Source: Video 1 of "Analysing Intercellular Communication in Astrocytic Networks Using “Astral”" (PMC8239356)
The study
The authors present software that finds calcium events in time-lapse images of astrocytes without pre-drawn regions of interest, and use it on primary mouse cortical astrocytes grown alone or with hippocampal neurons, with or without drugs.

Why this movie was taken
It accompanies the description of spontaneous calcium imaging in cultures kept for 21 days. Top panel ("Raw Data"): widefield fluorescence, most likely the calcium sensor GCaMP6f expressed in astrocytes (brighter when calcium rises); neurons, if present, do not carry it. Bottom panel ("Detected Waves"): the software's binary output for the same field, white where a group of pixels passes a standard-deviation threshold, black elsewhere. The caption does not say whether neurons are present or whether anything was added during filming. The methods give 5 frames per second; the printed clock runs from 00:00 to 03:59 (min:sec). Scale bar 50 µm.

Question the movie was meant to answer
When and where does calcium change in the astrocyte culture, over what area, and how does the detected map compare with the raw fluorescence?

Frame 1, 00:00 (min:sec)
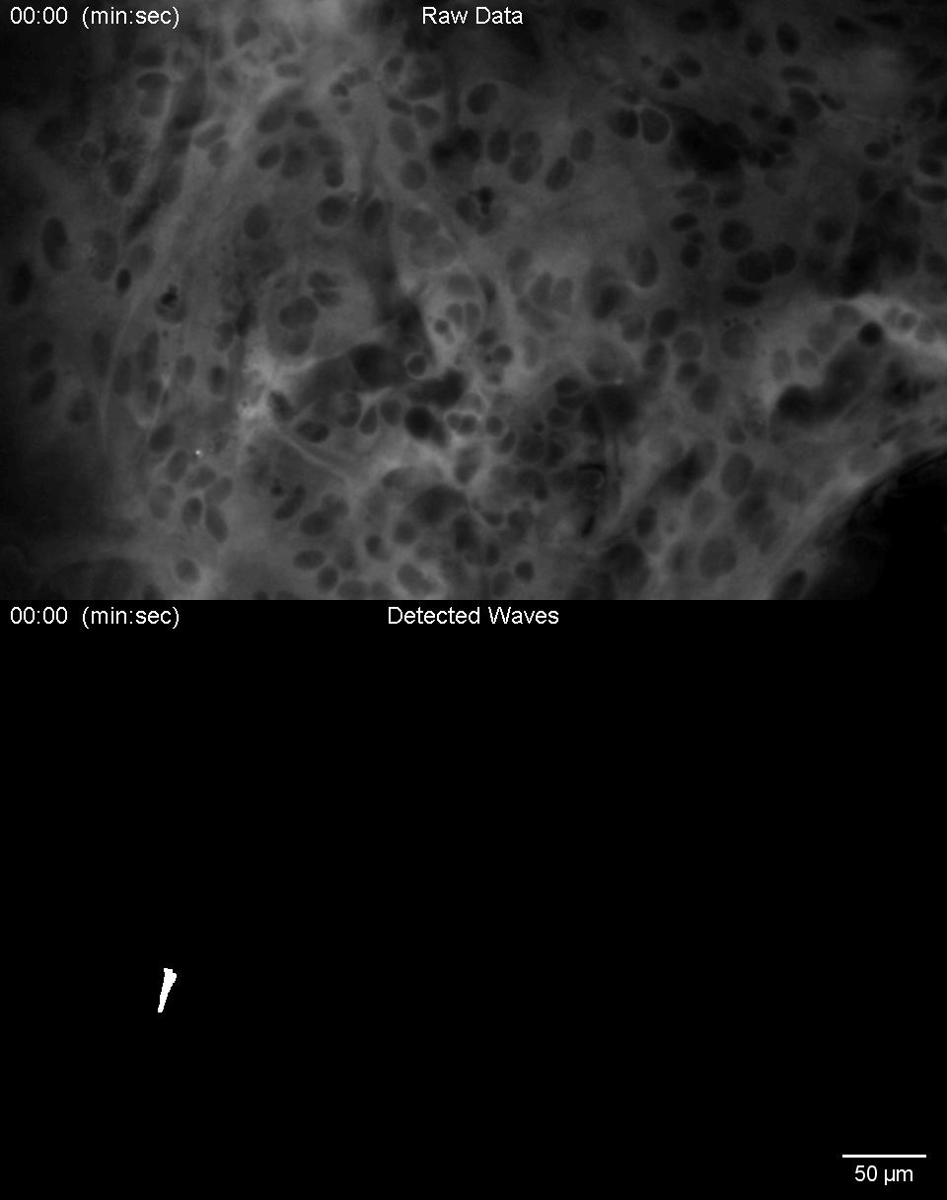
The system is a crowded sheet of cultured mouse cortical astrocytes, three weeks old. GCaMP6f, the likely sensor, fills the cytoplasm and appears largely excluded from nuclei, so each cell shows a dark oval nucleus in a glowing, overlapping cell layer. Some dark patches may be unlabelled cells or gaps; neurons, if present, would be invisible.

Astrocytes do not fire action potentials like neurons. In other work, transmitters or ATP acting on Gq-coupled receptors raise IP3, which opens IP3 receptors on the endoplasmic reticulum and releases calcium; SERCA pumps then refill the store. Calcium entry across the plasma membrane can also produce local events. Signals pass between cells as IP3 through connexin gap junctions or as released ATP. The recording asks whether spontaneous rises stay within one cell or recruit neighbours.

At the start, nearly the whole sheet is below the detection threshold. One narrow strip, about 25 µm long, is active, smaller than most cells' territory, so it probably marks a process or part of one cell rather than a network wave. The raw signal shows no obvious flare there, so the rise is probably modest. Brighter regions elsewhere may simply contain more sensor or thicker cytoplasm; a single frame cannot show that their calcium is raised.

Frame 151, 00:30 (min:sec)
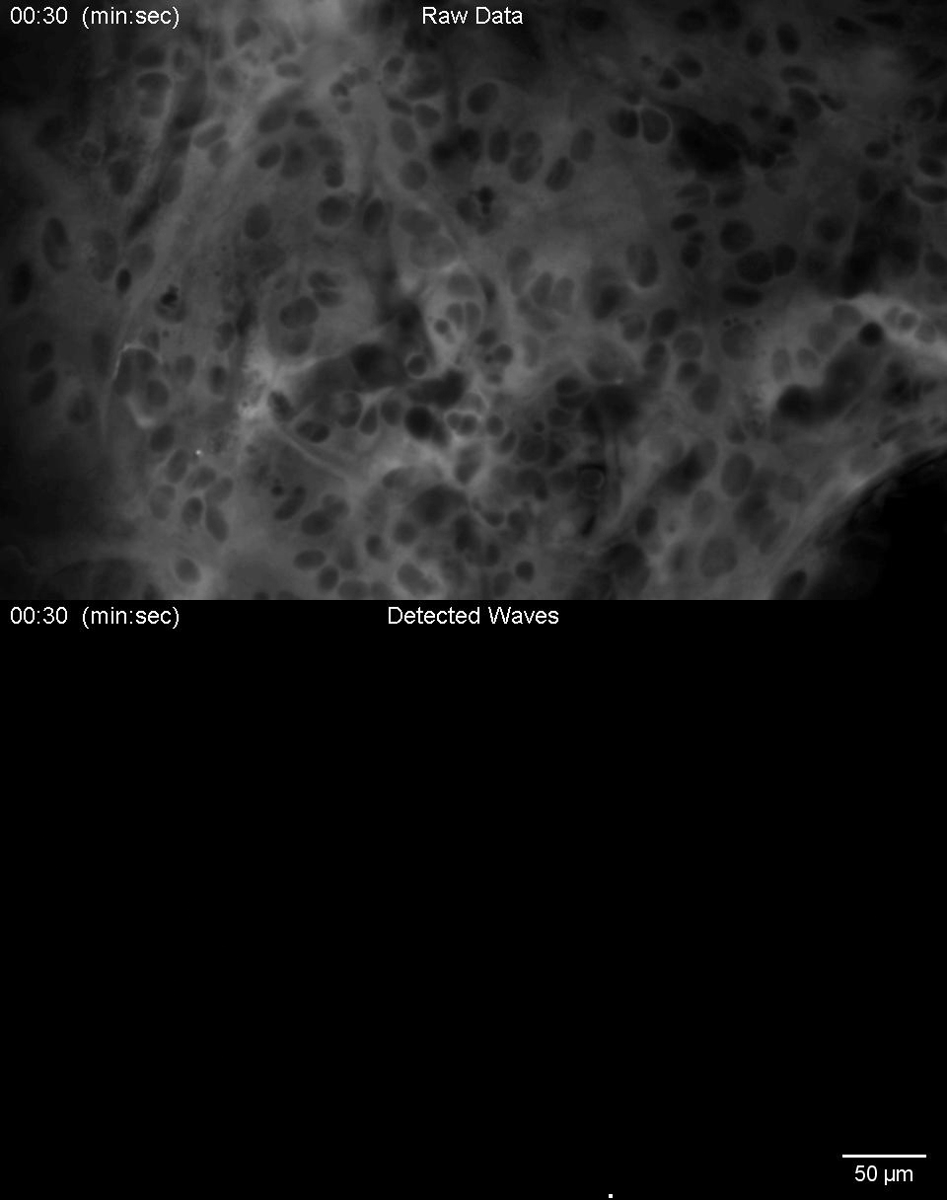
Over these 30 seconds the astrocytes act mostly independently, with brief local signals and no wave crossing the sheet. The first strip is gone by 4 s, when calcium rises in the cytoplasm of a large cell or cell group above the centre, beside a cluster of nuclei. This is the strongest event of the interval: about 25 µm is marked, the signal there roughly doubles by 5 s, and it fades by 10 s. The same place rises again, about half as strongly, at 16–18 s, with only a small mark. Local store release through IP3 receptors, repeated once stores and receptors had partly recovered, fits better than relay through gap junctions.

Elsewhere, a spot about 15 µm long near the left margin and another near the lower edge appear at 22–24 s, too scattered to be one wave. In a cell near the first strip, cytoplasm curving around dark nuclei brightens weakly from about 22 s and is still raised at 30 s, probably a prolonged small release. The detector does not mark it, so a blank map does not prove calcium is at rest.

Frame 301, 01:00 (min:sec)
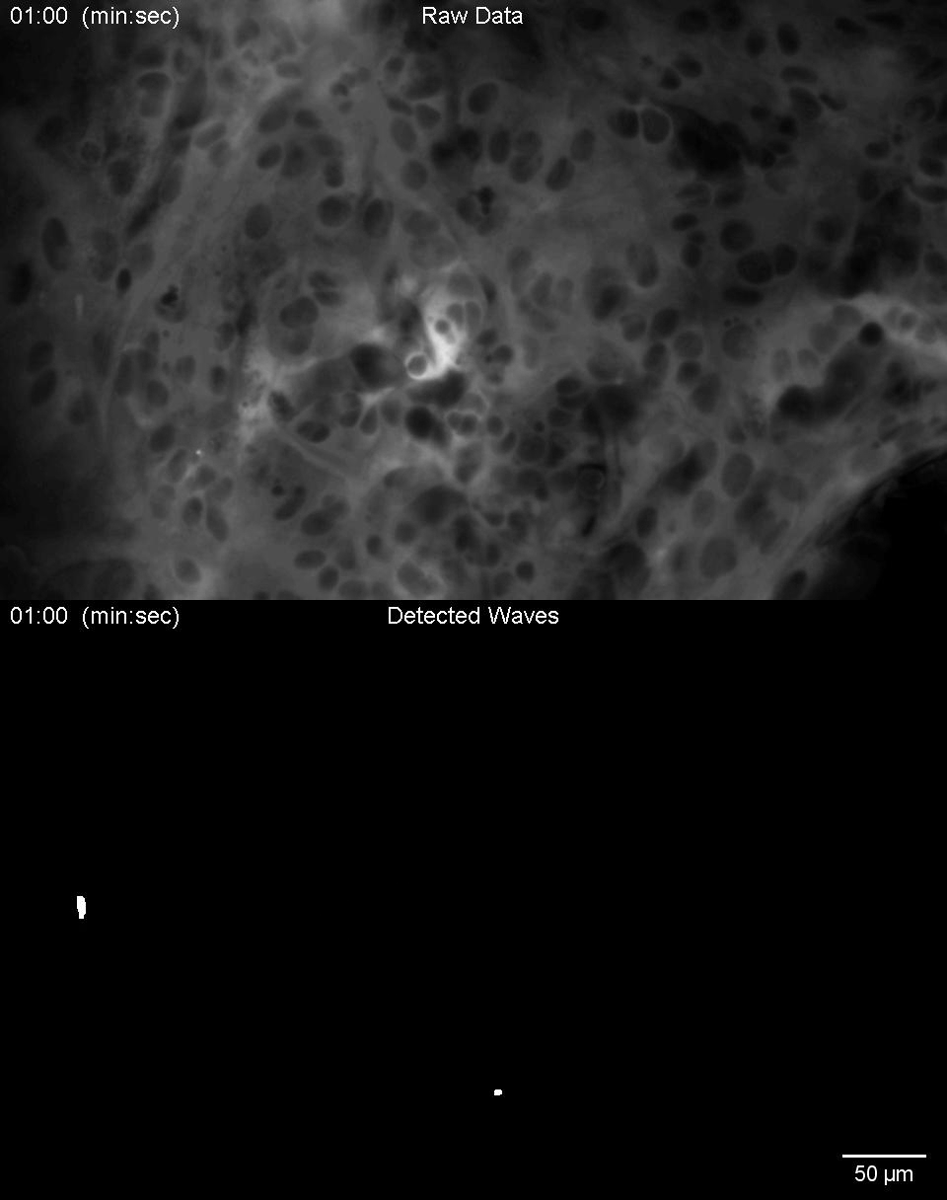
The astrocytes produce their first clearly multi-site calcium event here. At 36–46 s a small group of cells near the bright rim flares across about 40 µm and fades, wholly unmarked. Then a cluster of cells in the middle of the sheet ignites at about 45 s and is bright over some 75 µm by 48 s, including a slender tapering process at its side. Its radius grows from about 20 to 38 µm in 3 s, roughly 6 µm/s. By 55 s the core is dimming, while cytoplasm on its lower side brightens and detection moves to a 50 µm area about 40 µm away. That stepwise spread, under 10 µm/s, fits a short-range wave carried by IP3 through gap junctions or by released ATP, although independent responses to a shared trigger remain possible. It dies out within the neighbourhood, perhaps because the messenger dilutes below threshold.

At 60 s cytoplasm around two round nuclei in the cluster still glows, unmarked. A threshold set by each place's own variability could explain that, since this spot has already varied strongly. The earlier prolonged cell has faded, while a separate thin process near the left margin is now active.

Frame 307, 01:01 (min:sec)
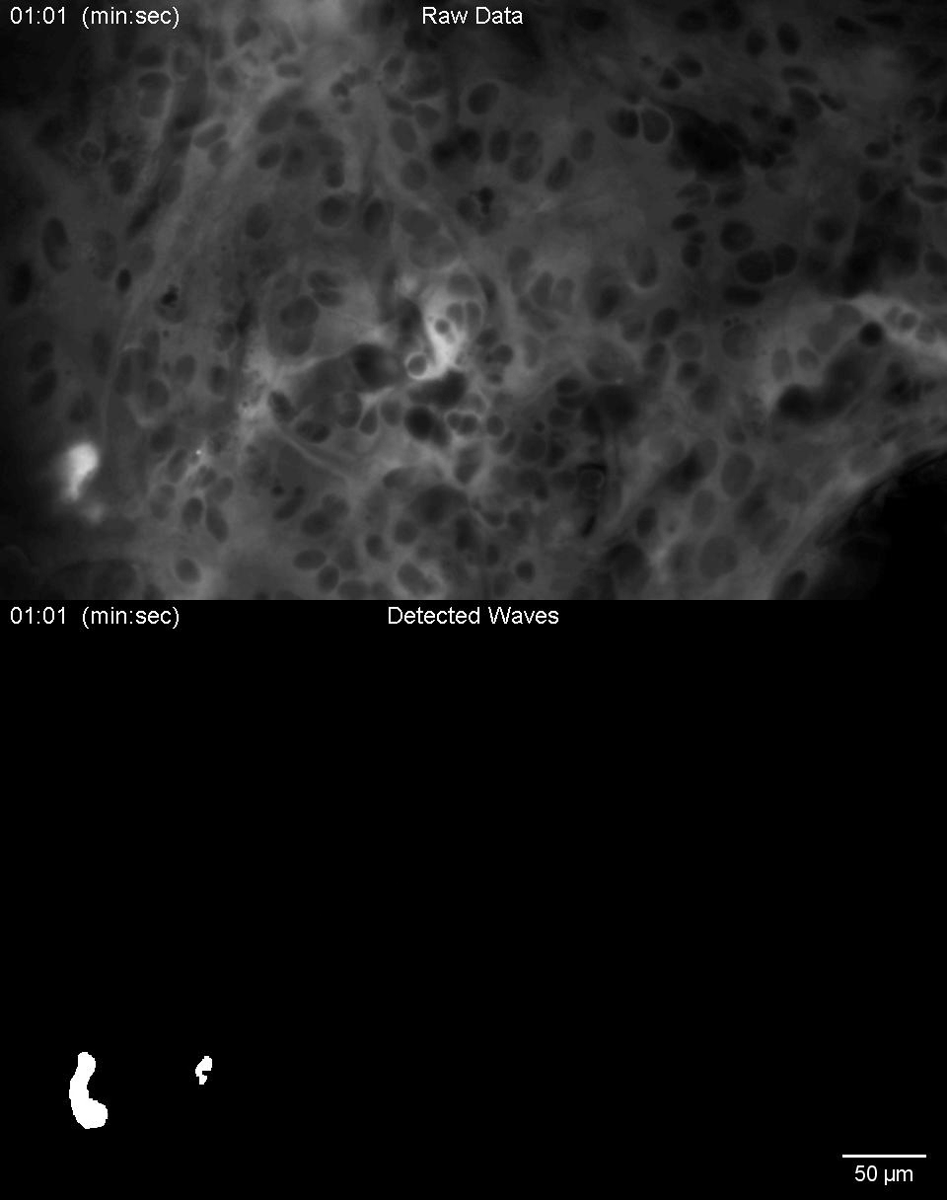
A cell, or a thick part of one, near the left margin undergoes the fastest calcium rise so far. At rest at 60.4 s, its signal has nearly doubled by 60.8 s and is more than three times its resting level now, among the brightest structures in the field. The detector marks a curved area about 45 µm long, including a dimmer lobe below. A climb this steep within a second suggests regenerative release, in which calcium sensitises neighbouring IP3 receptors, or rapid entry across the membrane. No dark nucleus shows, so an out-of-focus cell or drifting fluorescent material remains possible.

A smaller patch about 70 µm away is marked in the same frame, too soon for IP3 diffusion or ordinary ATP relay from the flare. Coincidence or a shared trigger fits better, and its raw change is slight. The thin process, roughly 95 µm from the flare, has already gone dark. The central cluster still glows unmarked, so the map again understates where calcium is raised.

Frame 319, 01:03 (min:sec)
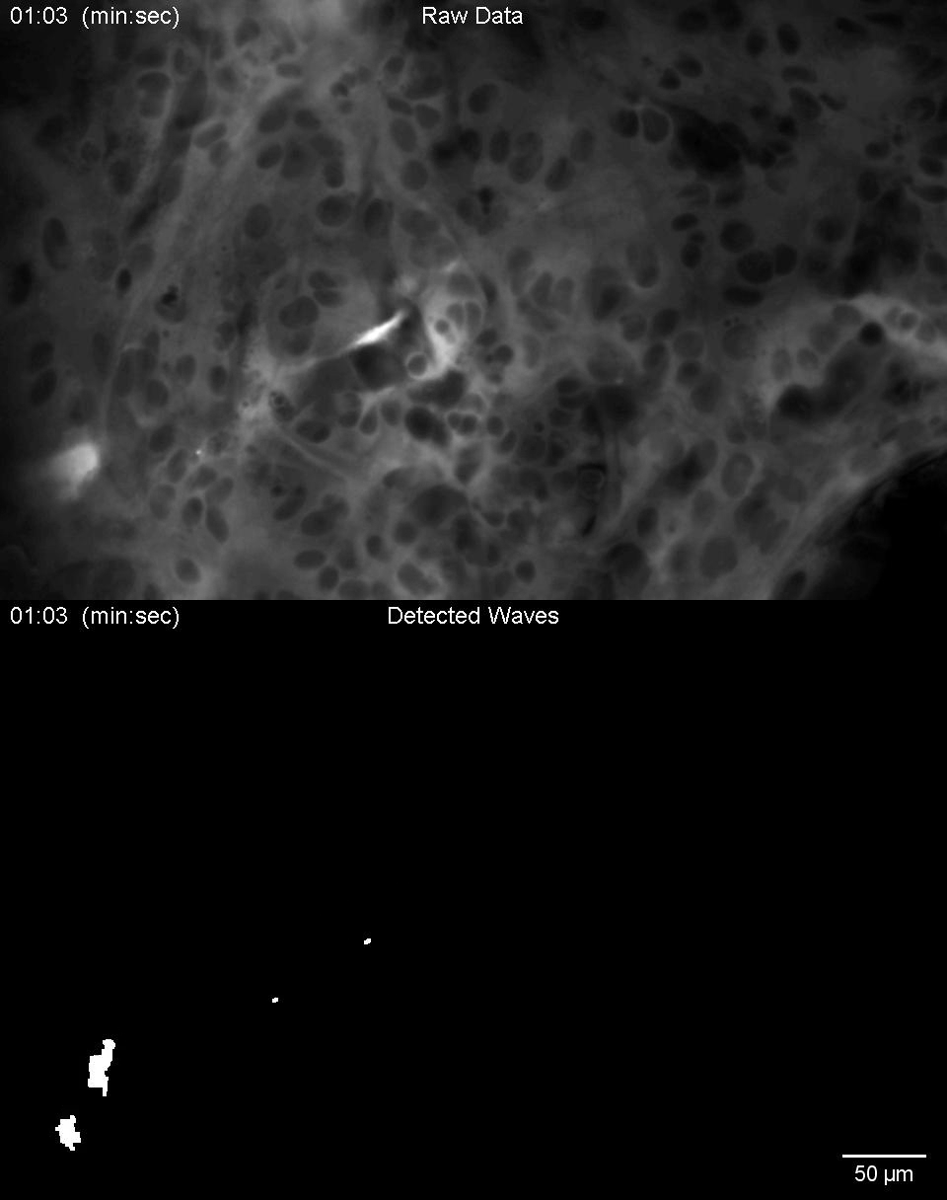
The flare near the left margin peaks at about 62 s and loses half its rise within a further 1.6 s, brightening and then dimming in place, which favours a real calcium transient over drifting material. Its detected area grows to roughly 85 by 55 µm within a second, larger than the bright body itself. Out-of-focus glow probably inflates this area, so it is not good evidence of spread to neighbours. By 63.6 s only fragments around the body are marked as the signal falls, consistent with calcium being pumped back into stores or out of the cell. The small patch 70 µm away flickers and is lost.

Beside the still-glowing central cluster, the slender process that flared with it at about 48 s lights again along about 35 µm, rising over about a second. It lies nearly 200 µm from the flare, too far for a typical messenger-driven wave to cross in this time. Repeat release from partly refilled stores, or delayed input from the cluster, is more plausible. Only a dot is marked on it despite its steep rise; having already flared strongly, this place may need a larger change to stand out from its own variation.

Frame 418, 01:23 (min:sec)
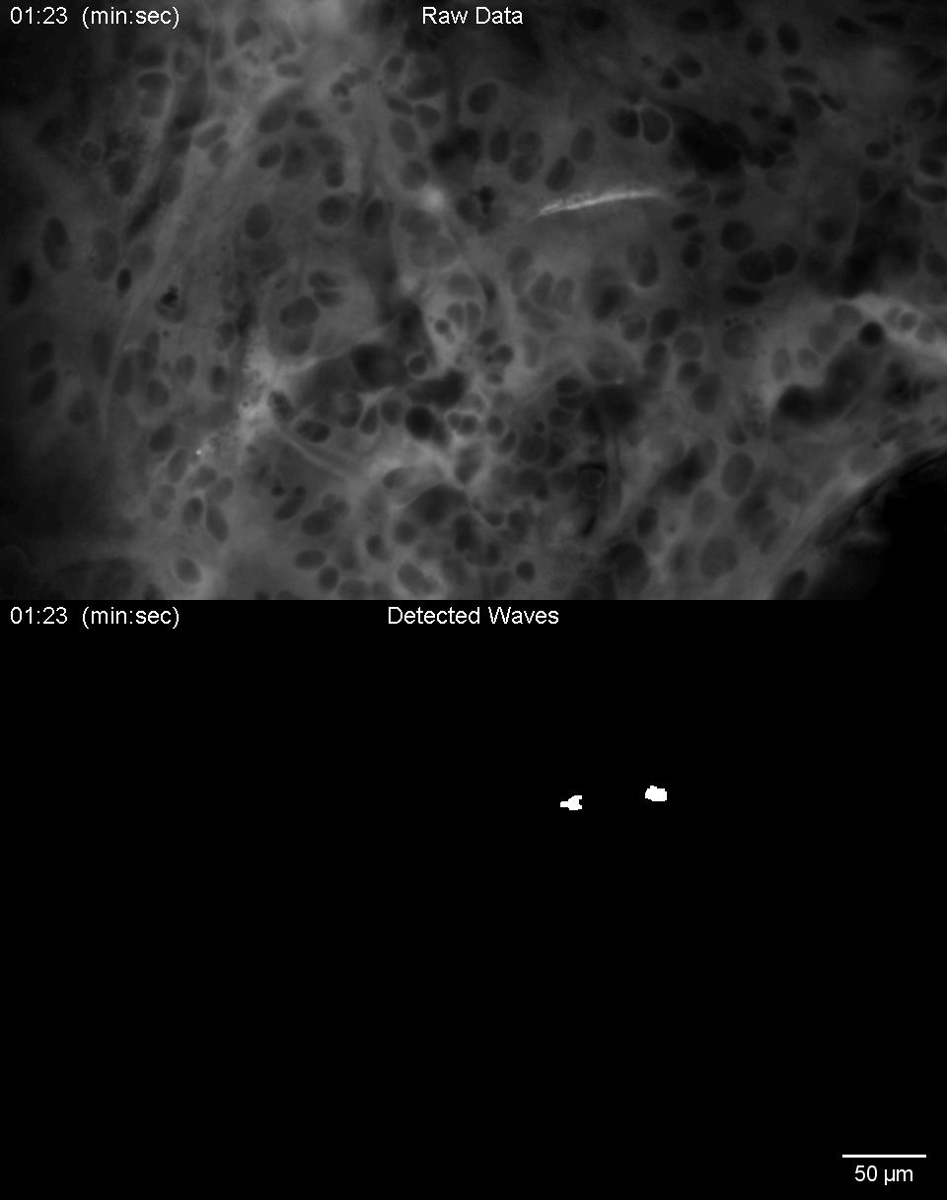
The astrocytes return to scattered signals, with no wave across the sheet. The left-margin flare has nearly cleared by 70 s, and the slender process beside the cluster and the cluster itself have dimmed, consistent with calcium clearance within seconds. Cytoplasm toward the lower right glows over about 30 µm in two peaks between 64 and 74 s, and a thin structure at lower left about 45 µm long brightens in steps, most strongly at 80–82 s.

One cell below the cluster shows calcium invading its body. A small spot is active by about 77 s; by 80 s cytoplasm curves brightly around a dark nucleus, and the detector marks a ring about 45 µm wide. By 83 s it has largely faded. This suggests local release recruiting stores through the soma, probably via IP3 receptors.

Another process, about 80 µm long, is faint at 80 s and bright along its length now. It lies roughly 200 µm from that cell and began before the cell faded, so independent activation is likelier than relay. A compact spot some 60 µm from its near end also glows, unmarked; the detector catches only two fragments of the process, underestimating its active length.

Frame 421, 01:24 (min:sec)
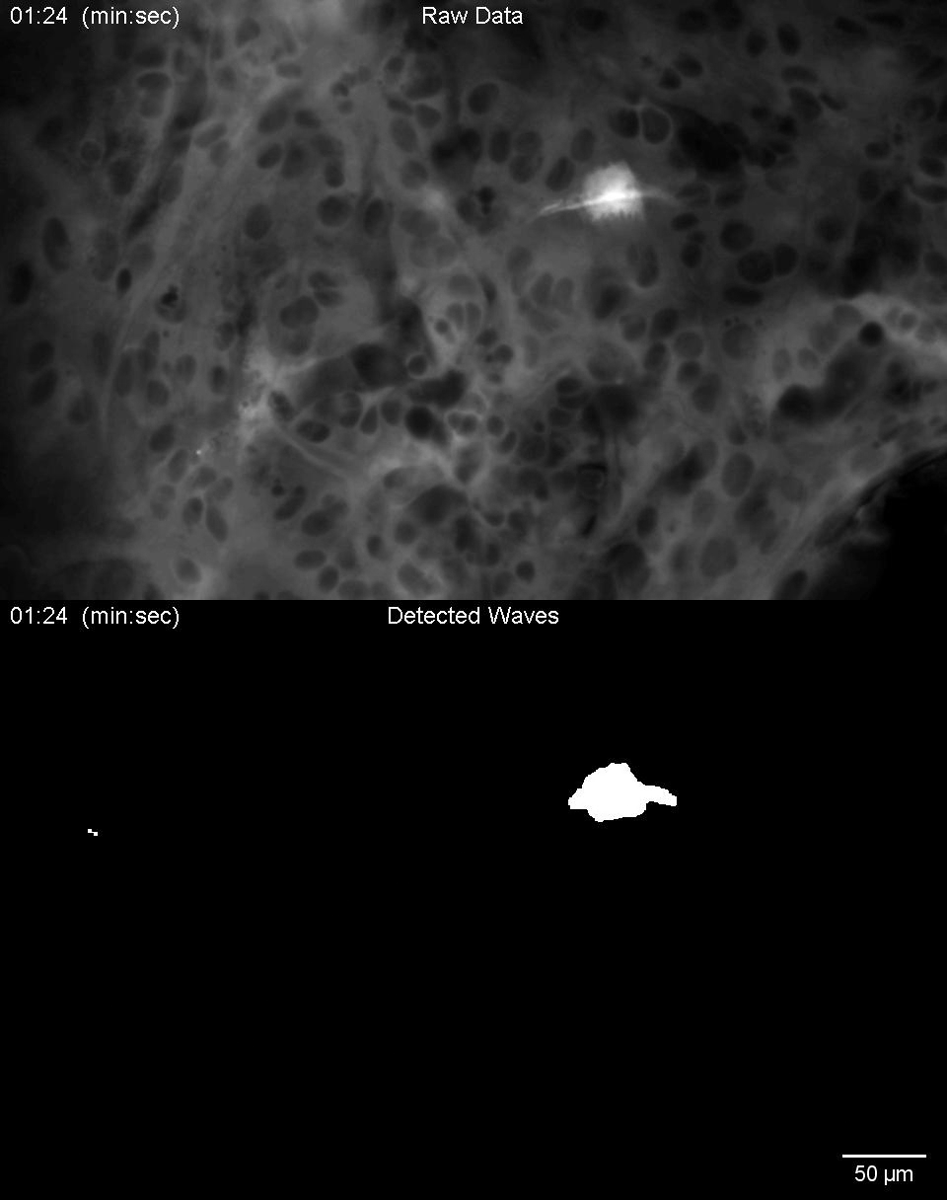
Calcium now jumps from the slender process into a broad patch of cytoplasm around its middle, the second abrupt flare in this culture. The process was already active for about 3 s. Within 0.2 s its middle swells with a faint glow, and 0.2 s later a patch about 35 µm across is among the brightest structures in the sheet. Its fringed edge suggests a thin, fine-branched sheet of the same astrocyte, though an overlapping cell is possible.

Filling a radius of some 15 µm this quickly implies at least 40 µm/s, faster than the waves of roughly 10–30 µm/s usually reported between astrocytes. Near-synchronous store release, primed by the process's raised calcium, or rapid entry across the membrane fits better than messenger diffusion. Cells around the patch do not brighten, so no relay is evident yet.

The detector's two fragments merge into one area about 65 µm long, now including the patch but still missing the near end of the process. The distant speck at the left may be noise.

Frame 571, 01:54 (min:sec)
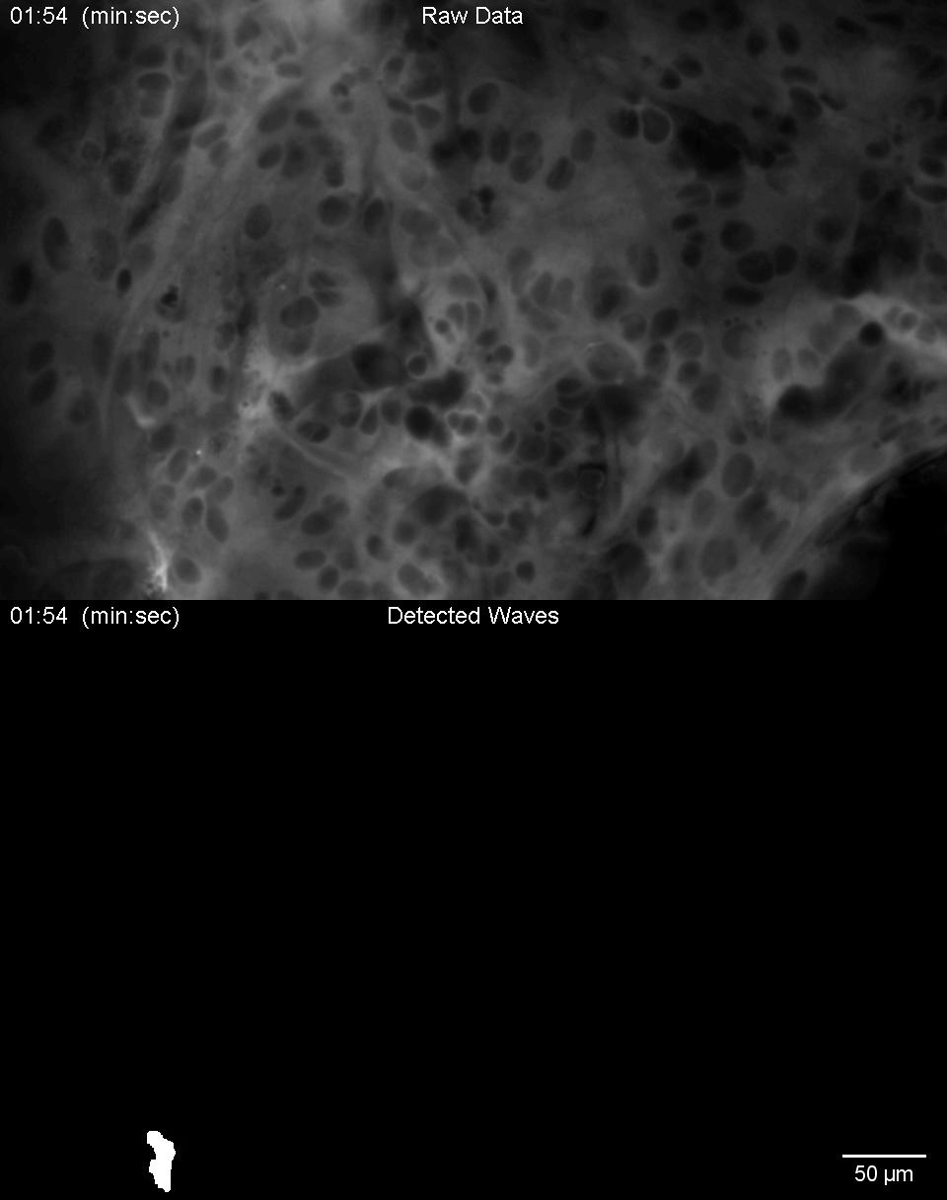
The flare relaxes far more slowly than it ignited, as expected when SERCA and membrane pumps clear calcium after rapid release. The patch has lost about a third of its rise by 88 s and most of it by 95 s; its process lingers faintly to about 100 s. This decay is much slower than the left-margin flare's, suggesting prolonged release or slower clearance. At 88 s only a broken rim about 20–25 µm from the patch's centre is marked, while the bright centre is not; calcium may be creeping outward, but threshold effects could equally produce a rim.

Other sites fire too. At 85 s a patch some 100 µm from the flare peaks, and cytoplasm beside the dark, probably cell-free area rises over about 30 µm and stays raised beyond 100 s. At 90–92 s a process about 35 µm long below the patch and a site near the upper edge flare. Two short processes glow unmarked at 108 s. At 111 s a compact site above the centre flares, also unmarked, close to the spot that glowed at 83 s. Now a branched structure near the lower-left edge flares, with about 35 µm marked. These places are far apart and out of step, so mostly independent onsets are likely.

